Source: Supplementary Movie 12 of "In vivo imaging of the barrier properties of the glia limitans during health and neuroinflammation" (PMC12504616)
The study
The authors made an Aqp4-mRuby3 knock-in mouse to image the glia limitans, the astrocyte layer bordering the CNS tissue, in living mice. Crossed with VE-cadherin-GFP mice it gives a "CNS border reporter", used to place immune cells in CNS compartments.

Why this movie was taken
It follows transferred T cells in a female border reporter mouse with active EAE, a multiple sclerosis model (clinical score 2). Naive GFP+ 2D2 CD4 T cells (MOG-specific) were injected the day before immunization. Anaesthetised mice were imaged by two-photon microscopy, according to the text through a cervical spinal cord window at disease peak. The title card places the view at perivascular spaces. Red: AQP4-mRuby3, glia limitans. Green: GFP of T cells, and VE-cadherin-GFP at endothelial and leptomeningeal junctions. Blue: second harmonic signal from collagen (dura mater, trabeculae, subpial). A 3D view is at left; the right half is empty in the last frame, and its use earlier is not known. Scale bar 60 µm; the clock ends at 9:20, probably min:s.

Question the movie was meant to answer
Where are the T cells relative to the vessel and the glia limitans, and how do they behave over time?

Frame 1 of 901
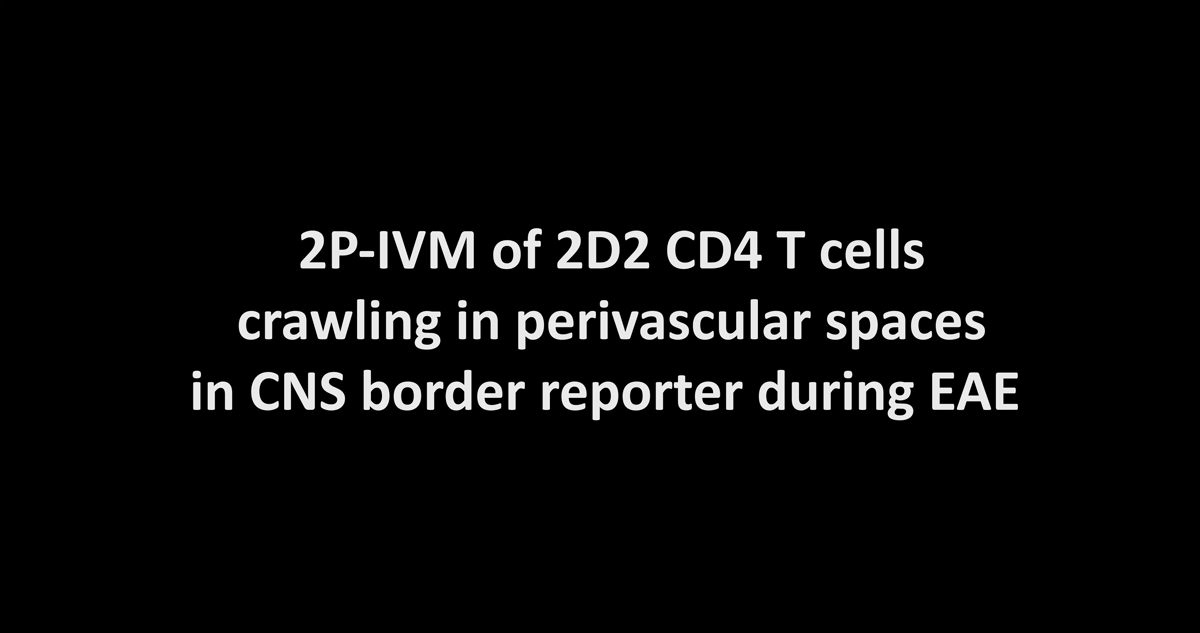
The system is the border between blood and spinal cord tissue in a mouse with EAE. Endothelial cells, joined by VE-cadherin, line the vessel. Around it, astrocyte endfeet rich in the water channel AQP4 form the glia limitans, backed by a parenchymal basement membrane. Where vessels larger than capillaries enter the cord, a perivascular space lies between these two barriers.

From other EAE work, activated CD4 T cells cross the endothelium first, then gather in this space, where antigen-presenting cells can show them myelin peptide. Restimulated cells can pass the glia limitans, a step linked to clinical disease. The 2D2 cells carry a receptor for MOG, so they could be restimulated here.

AQP4-mRuby3 marks the outer wall of the space and VE-cadherin-GFP the inner one, so a T cell can be placed in the lumen, between the walls or in the parenchyma. T cells and junctions share GFP, so shape and movement must separate them: motile bodies against fixed seams.

This frame is only a title card, so no tissue state can be read yet. It says the T cells crawl in perivascular spaces; the coming frames must show whether they stay between the walls. At score 2, infiltration is probably already under way.

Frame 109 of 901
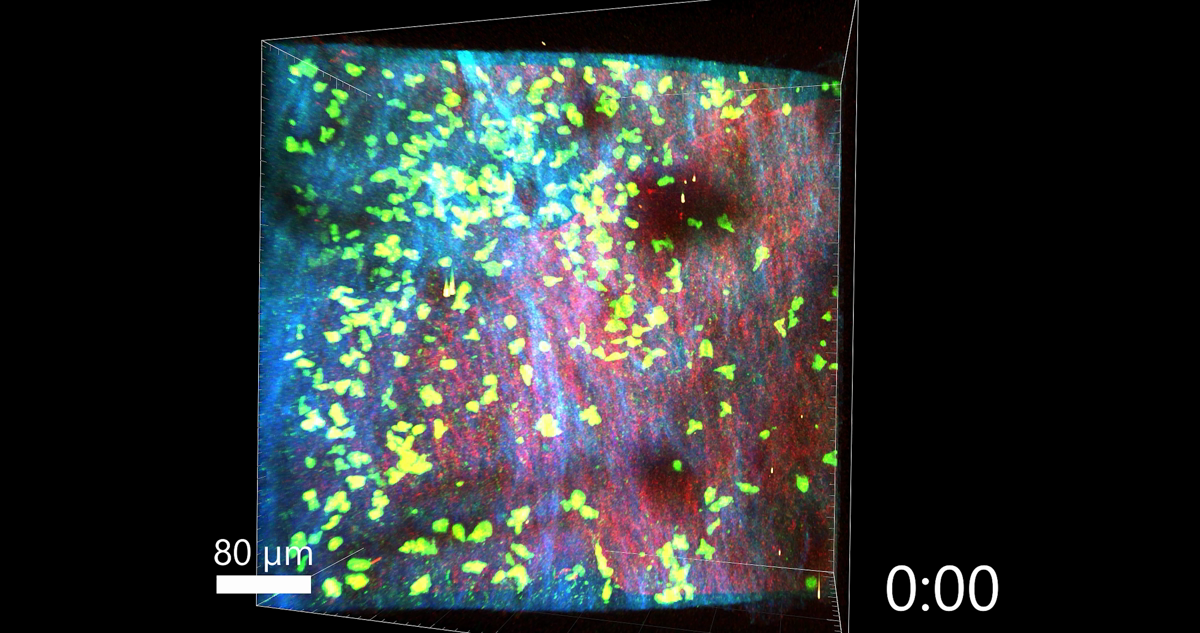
MOG-specific T cells have already accumulated in large numbers at this spinal cord border: at 0:00, well over a hundred GFP-bright bodies, mostly about 10–20 µm across, are scattered through the volume. This supports the earlier guess that infiltration was under way at score 2. Naive cells should be rare here, so these were probably primed after immunization, expanded and recruited.

They are distributed unevenly, crowding where collagen signal is strong and thinning over the AQP4-rich side. Meningeal or perivascular retention, perhaps around antigen-presenting cells, could explain this, but so could local entry from a nearby vessel. Many cells are elongated or lobed, as crawling T cells are, while others are rounder; no movement can be judged yet.

The projection stacks collagen, glia limitans and T cells, so overlap with AQP4 does not show crossing. VE-cadherin seams are not clear enough to trace a vessel wall, and the dark patches may be vessels or their shadows.

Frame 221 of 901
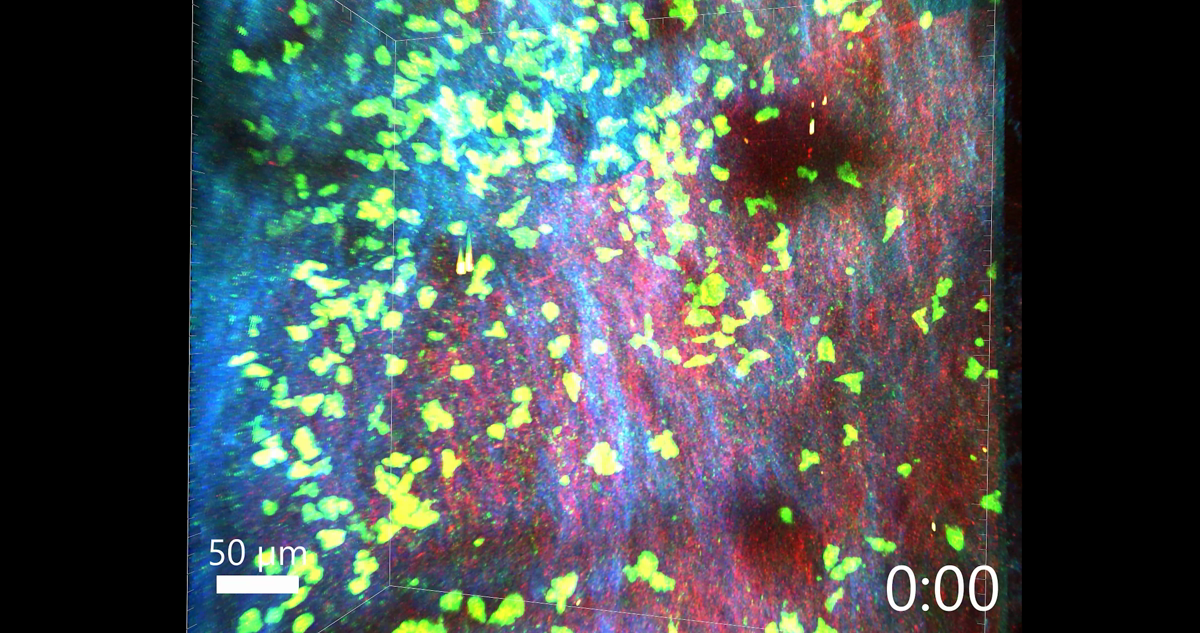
The T cells, glia limitans and collagen have not changed, because the clock stays at 0:00 while the view turns and moves closer. The same cells keep their shapes and neighbours, so nothing can yet be said about migration.

The closer view does sharpen the snapshot. Several T cells are polarised, including one beside the larger dark patch with a broad body and a narrow tail. This is the form of an amoeboid T cell with a leading edge and a trailing uropod, so it was probably crawling when imaged. Others touch in small groups, which could reflect shared contact with an unlabelled antigen-presenting cell, or simply crowding or overlap in depth.

A few T cells appear against the dark patch, roughly 80 µm across, where AQP4 and collagen signals are weak. They may lie in or around a vessel there, or above tissue shadowed by blood; a section through the depth is needed to decide.

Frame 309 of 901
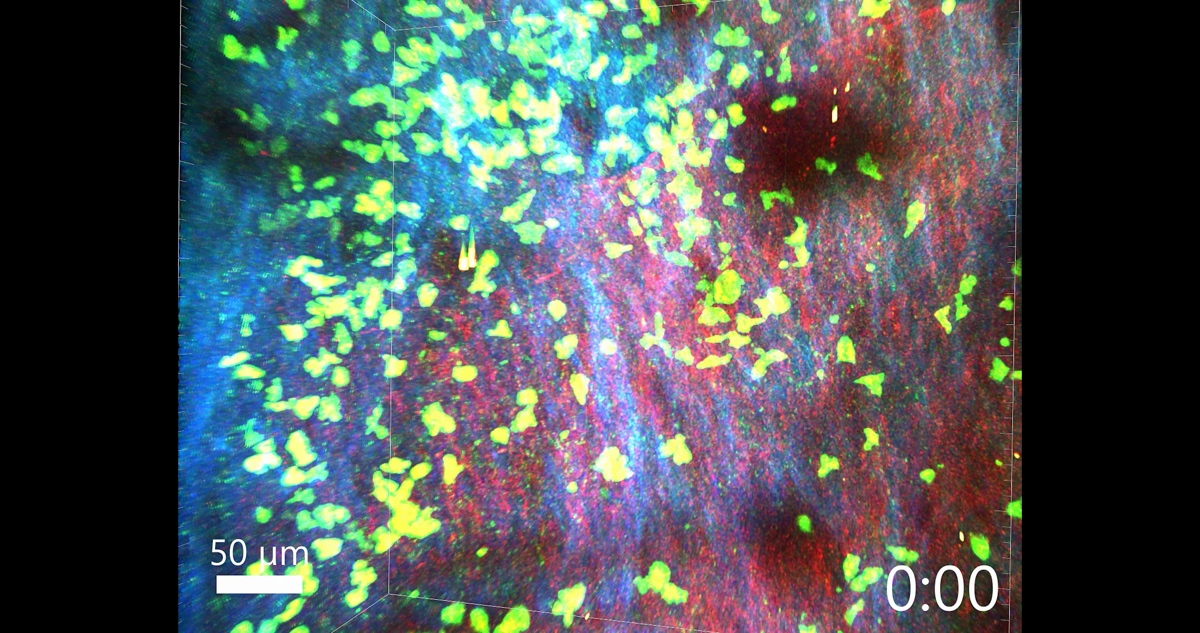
The T cells and the border around them have not changed: the clock still reads 0:00, and the volume only tilts slightly and returns partway. Each cell keeps its outline and neighbours, including the tailed cell beside the larger dark patch and the clusters next to it, so the small shifts are changes of viewpoint, not crawling.

The tilt does not settle which compartment the cells occupy. The few T cells over the dark patch move almost together with its edges, so this small change of angle cannot separate cells inside a vessel from cells in the perivascular space or above shadowed tissue. AQP4 and collagen signals still overlap in projection, and no continuous endothelial seam can be followed around the patch. The thin, very bright streaks there are unlike T cell bodies and should not be counted as such. Crawling, and confinement by the glia limitans, both remain untested.

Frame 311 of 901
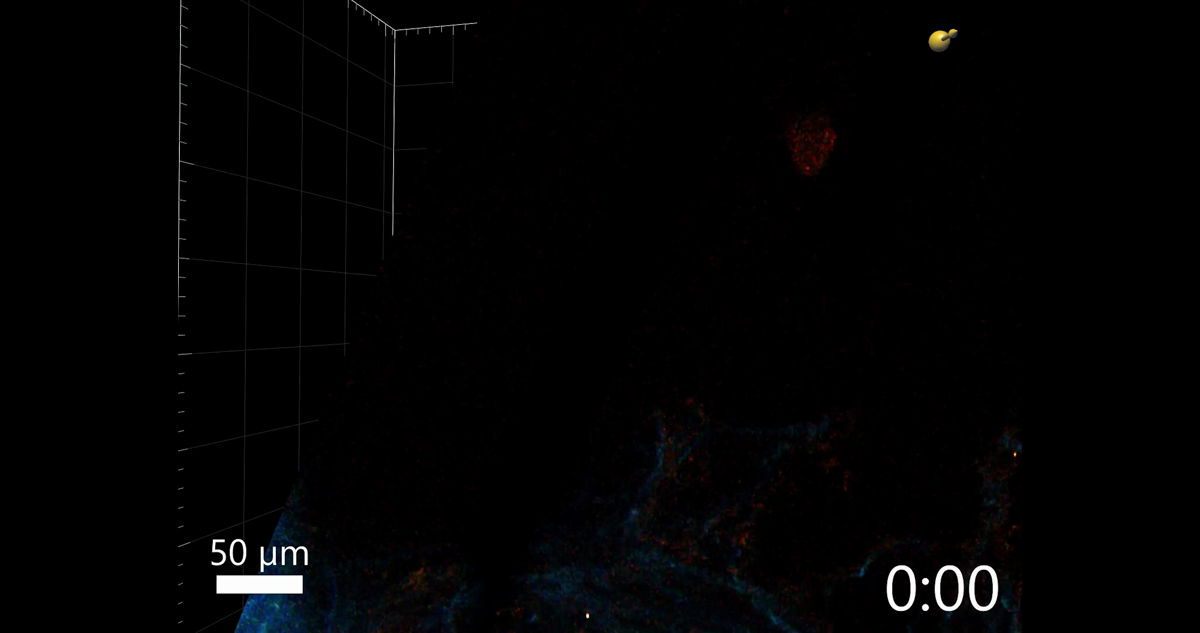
The T cells have not left or died: the clock still reads 0:00, and their disappearance, with most of the border, reflects the volume being cut open to show tissue at a limited depth. What remains contains no recognisable T cell bodies, so the dense infiltrate seen in projection mostly lies in the depths now hidden and does not fill the whole volume.

The cut begins to separate the border layers. Collagen forms a broad edge at one side and thin, curved strands elsewhere, as connective tissue outside the cord would when sectioned. Sparse signal in the AQP4-mRuby3 channel lies among the strands, and an isolated island about 35 by 40 µm lies roughly where the larger dark patch was. Neither shows the continuous sheet expected of astrocyte endfeet, and no vessel channel or endothelial seam accompanies them, so this is more likely autofluorescent tissue over the cord than glia limitans. Absorbing tissue there could also shade what lies below, which would make the dark patch a shadow rather than a vessel. The position of the T cells relative to the barriers remains undecided until the section reaches them.

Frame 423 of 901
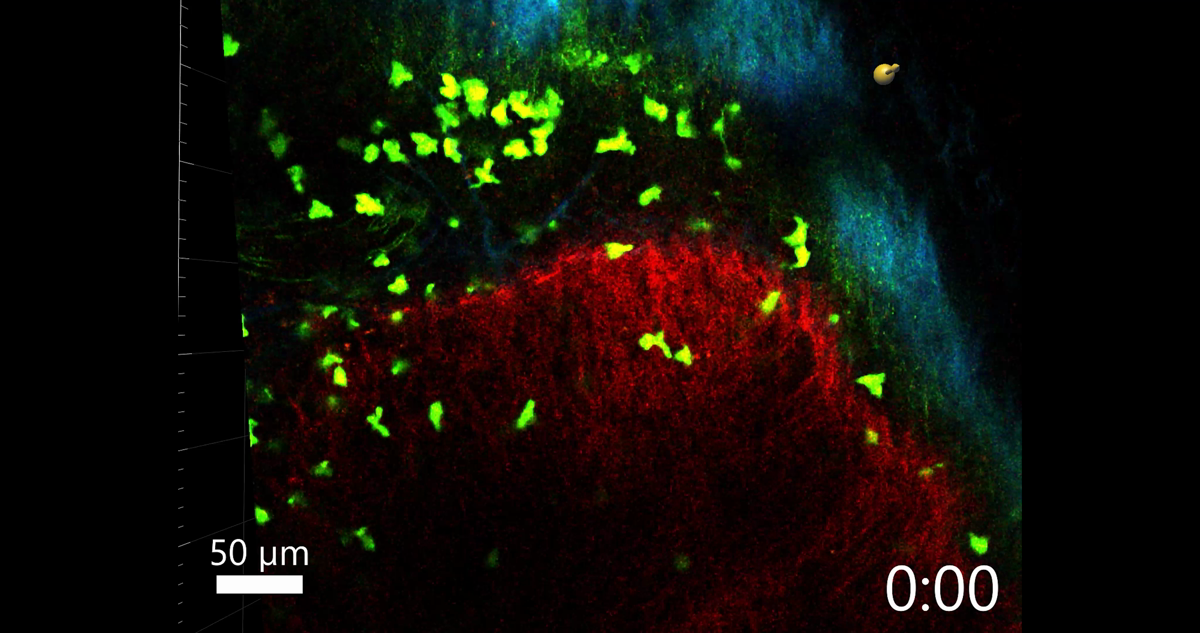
Nothing has moved, since the clock still reads 0:00, but the section now passes inward through the border and shows where many T cells sit. Beneath the collagen-rich dura comes a fine mesh of VE-cadherin junctions, probably arachnoid mater, which carries this label just under the dura in the cervical cord (PMC10511632). Below it is a space crossed by thin collagen trabeculae, then the dense AQP4 of the glia limitans at the cord surface.

Many T cells, including the densest cluster, occupy that subarachnoid space, which favours leptomeningeal accumulation outside the glia limitans. Fewer lie within the AQP4-rich area. These could be in the parenchyma, in perivascular spaces or just above a curved surface, because the section has some thickness.

Thin, parallel GFP seams beside the cluster look like junctions of elongated endothelial cells, so a surface vessel probably runs there and could be a local source of T cells.

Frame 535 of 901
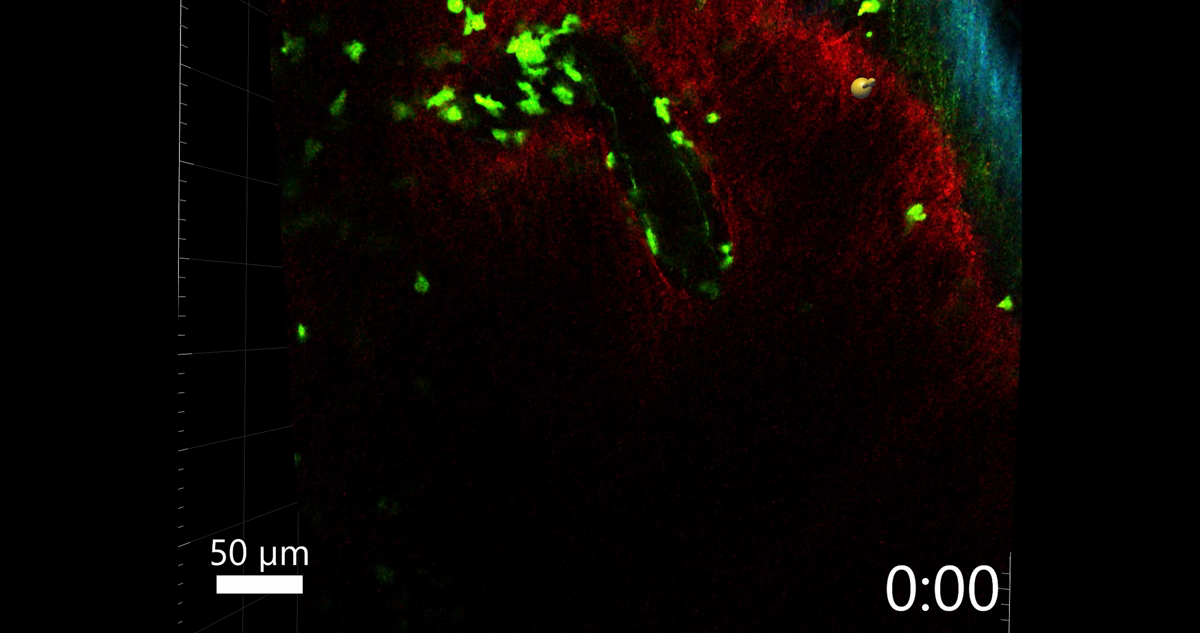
At this same instant (clock still 0:00), the deeper section shows T cells packed around a vessel where it enters the spinal cord. Thin VE-cadherin seams flank a dark lumen in a vessel about 40 µm wide, and an AQP4 line of glia limitans runs just outside them. Most associated T cells lie between the two: the section first cuts a dense layer over the vessel, then T cells along both sides and around the end, as expected of a sleeve in the perivascular space. Few, if any, appear in the lumen.

The dense group at the mouth suggests this space opens into the subarachnoid space, so T cells could arrive from there or across this vessel's wall; a still volume cannot tell. A few lie beyond the AQP4 line, possibly in the parenchyma or around other vessels. Retention by the glia limitans or by antigen-presenting cells could both explain the sleeve. Signal fades with depth, so deep T cells may be undercounted.

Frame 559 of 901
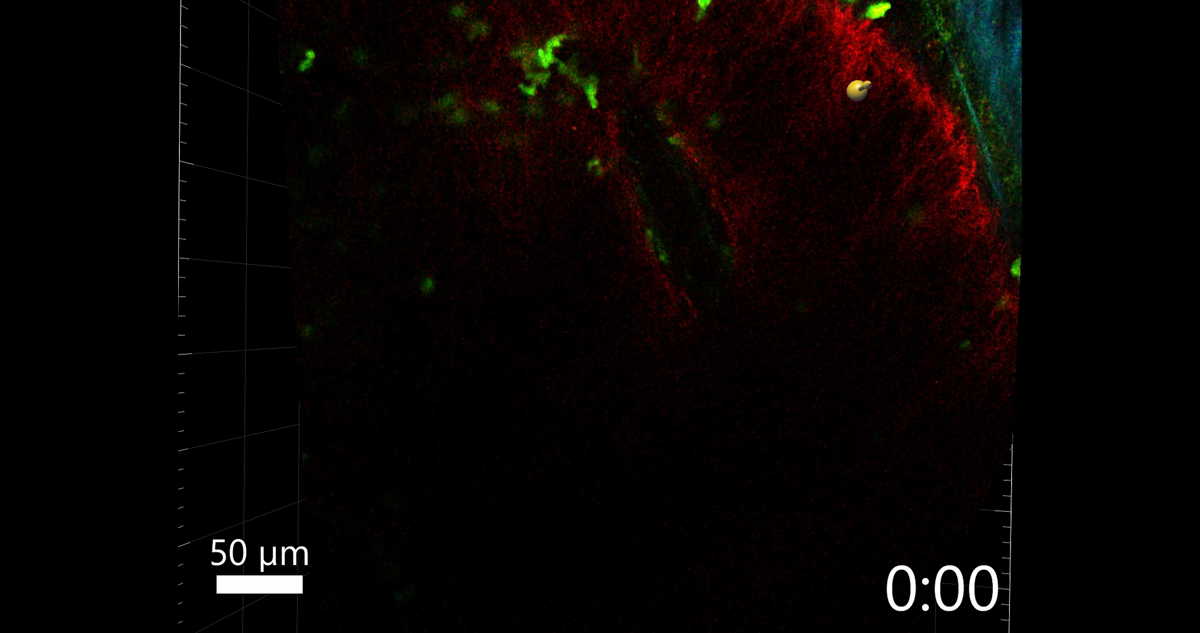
The T cells and both barriers are unchanged, since the clock stays at 0:00; the section moves deeper, so T cells that dim are passing out of the plane, not leaving. AQP4-positive endfeet still line both sides of the dark vessel, so the glia limitans follows it inward as a continuous-looking sheath. The T cells and VE-cadherin seams inside that sheath fade together, leaving a few faint bodies along the walls.

One T cell does the opposite. It sharpens in the wedge of tissue between the surface glia limitans and the vessel's sheath, about 10–15 µm outside the sheath's AQP4 wall and beneath the surface AQP4 layer. It is therefore a good parenchymal candidate, although a small vessel's perivascular space is not excluded. Because it brightens at this depth, the sleeve's fading is not only lost light: fewer T cells may line the vessel here, or the plane may be leaving its midline.

The group at the vessel mouth shrinks to a few bright, elongated, touching cells, so it is several cells deep. A T cell just inside the surface glia limitans also fades; it too could be parenchymal. Outside that layer, a thin collagen strand appears, probably a trabecula or dural fibre.

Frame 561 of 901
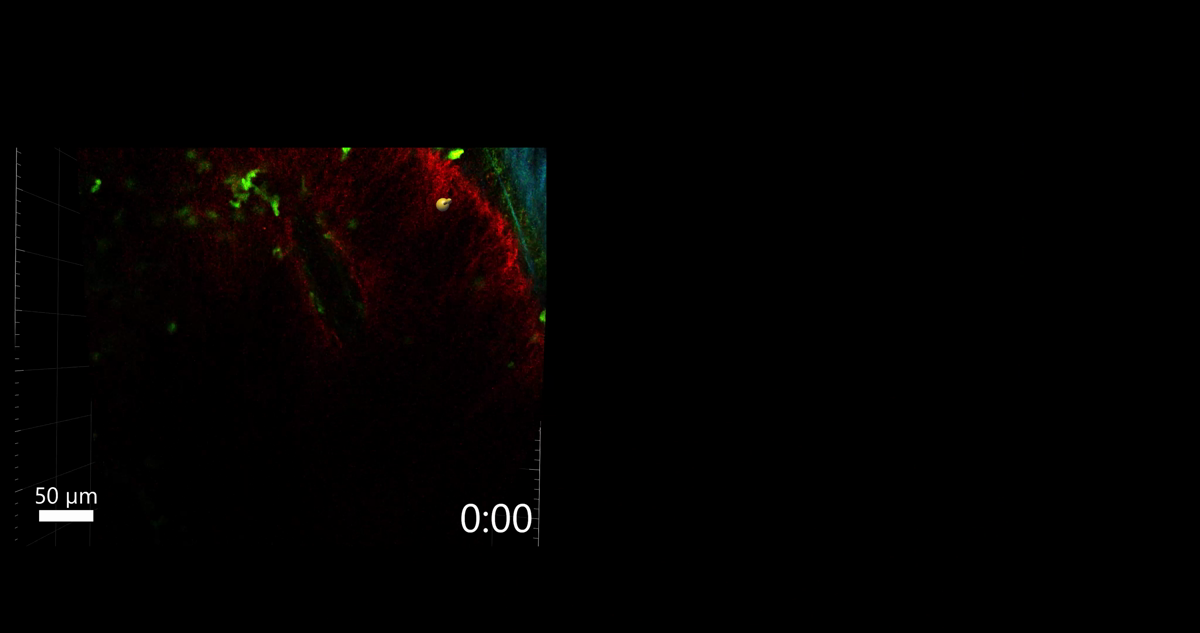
The T cells, vessel and glia limitans have not changed: the clock still reads 0:00, and the same section is only redrawn smaller, leaving the other half empty, probably for a second view. The T cells in the group at the vessel mouth keep their shapes and contacts, so nothing can be said yet about crawling.

The section still gives a useful starting map. A few T cells lie along the vessel wall inside the AQP4-positive endfeet, including an elongated one aligned with the vessel, as expected of a cell squeezed into the narrow perivascular space. Two lie outside that AQP4 line: the T cell in the tissue wedge between sheath and cord surface, and a dim, rounder one on the vessel's other side. Both could be parenchymal, or in the sheath of a vessel too small to recognise. The smooth ball inside the surface glia limitans is a software marker, not a cell. Only time-lapse can show whether T cells follow the vessel, stay put or cross the glia limitans.

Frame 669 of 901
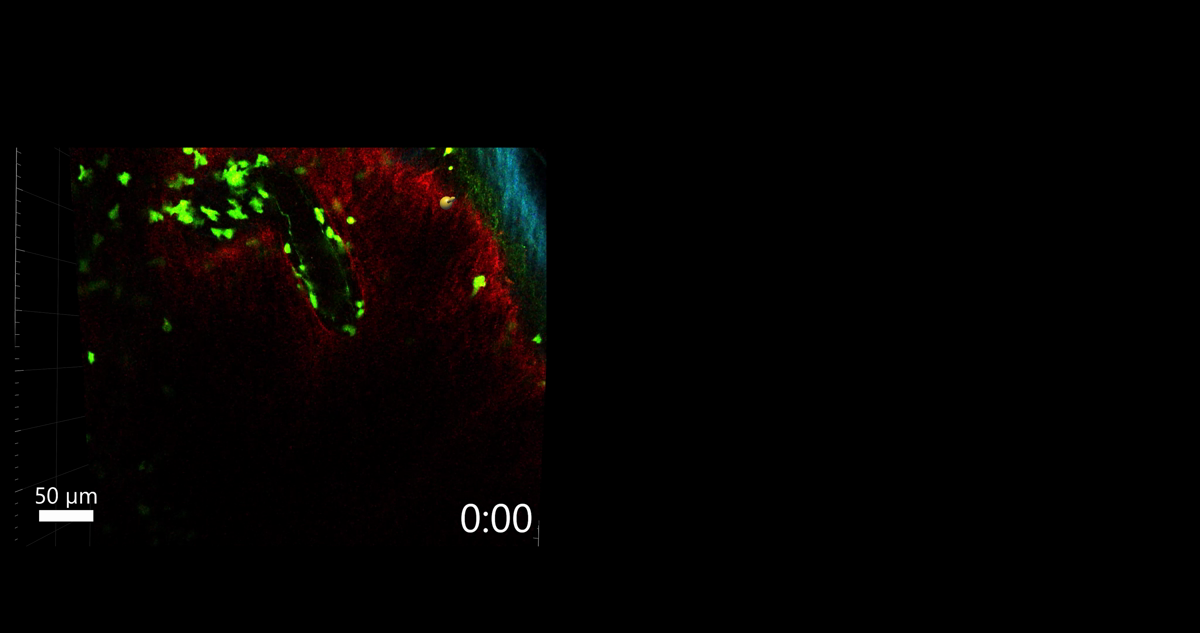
The T cells and border have not changed, since the clock still reads 0:00; the section runs deeper, past the vessel, and then returns to a plane through it. The same T cells fade and reappear in reverse order, so this is depth, not migration.

Just below the vessel's best plane, the T cell in the tissue wedge is at its brightest, clearly outside the sheath's AQP4 wall, while only about one T cell remains along that wall. The perivascular sleeve therefore does thin there. In the deepest planes nearly everything except the cord's edge is dark, so beyond this depth T cells cannot be counted.

Back at the starting level, about a dozen T cells line both sides and the end of the vessel, between the thin VE-cadherin seam and the AQP4 line, with the dark lumen nearly empty. At the vessel mouth, the AQP4 edge beneath the dense T cell group appears to bend into the vessel's sheath, strengthening the case that subarachnoid and perivascular spaces connect here. One rounded body sits just beyond the sheath's AQP4 line, and a T cell lies within the AQP4-rich surface layer; both could be parenchymal, but neither was seen crossing.

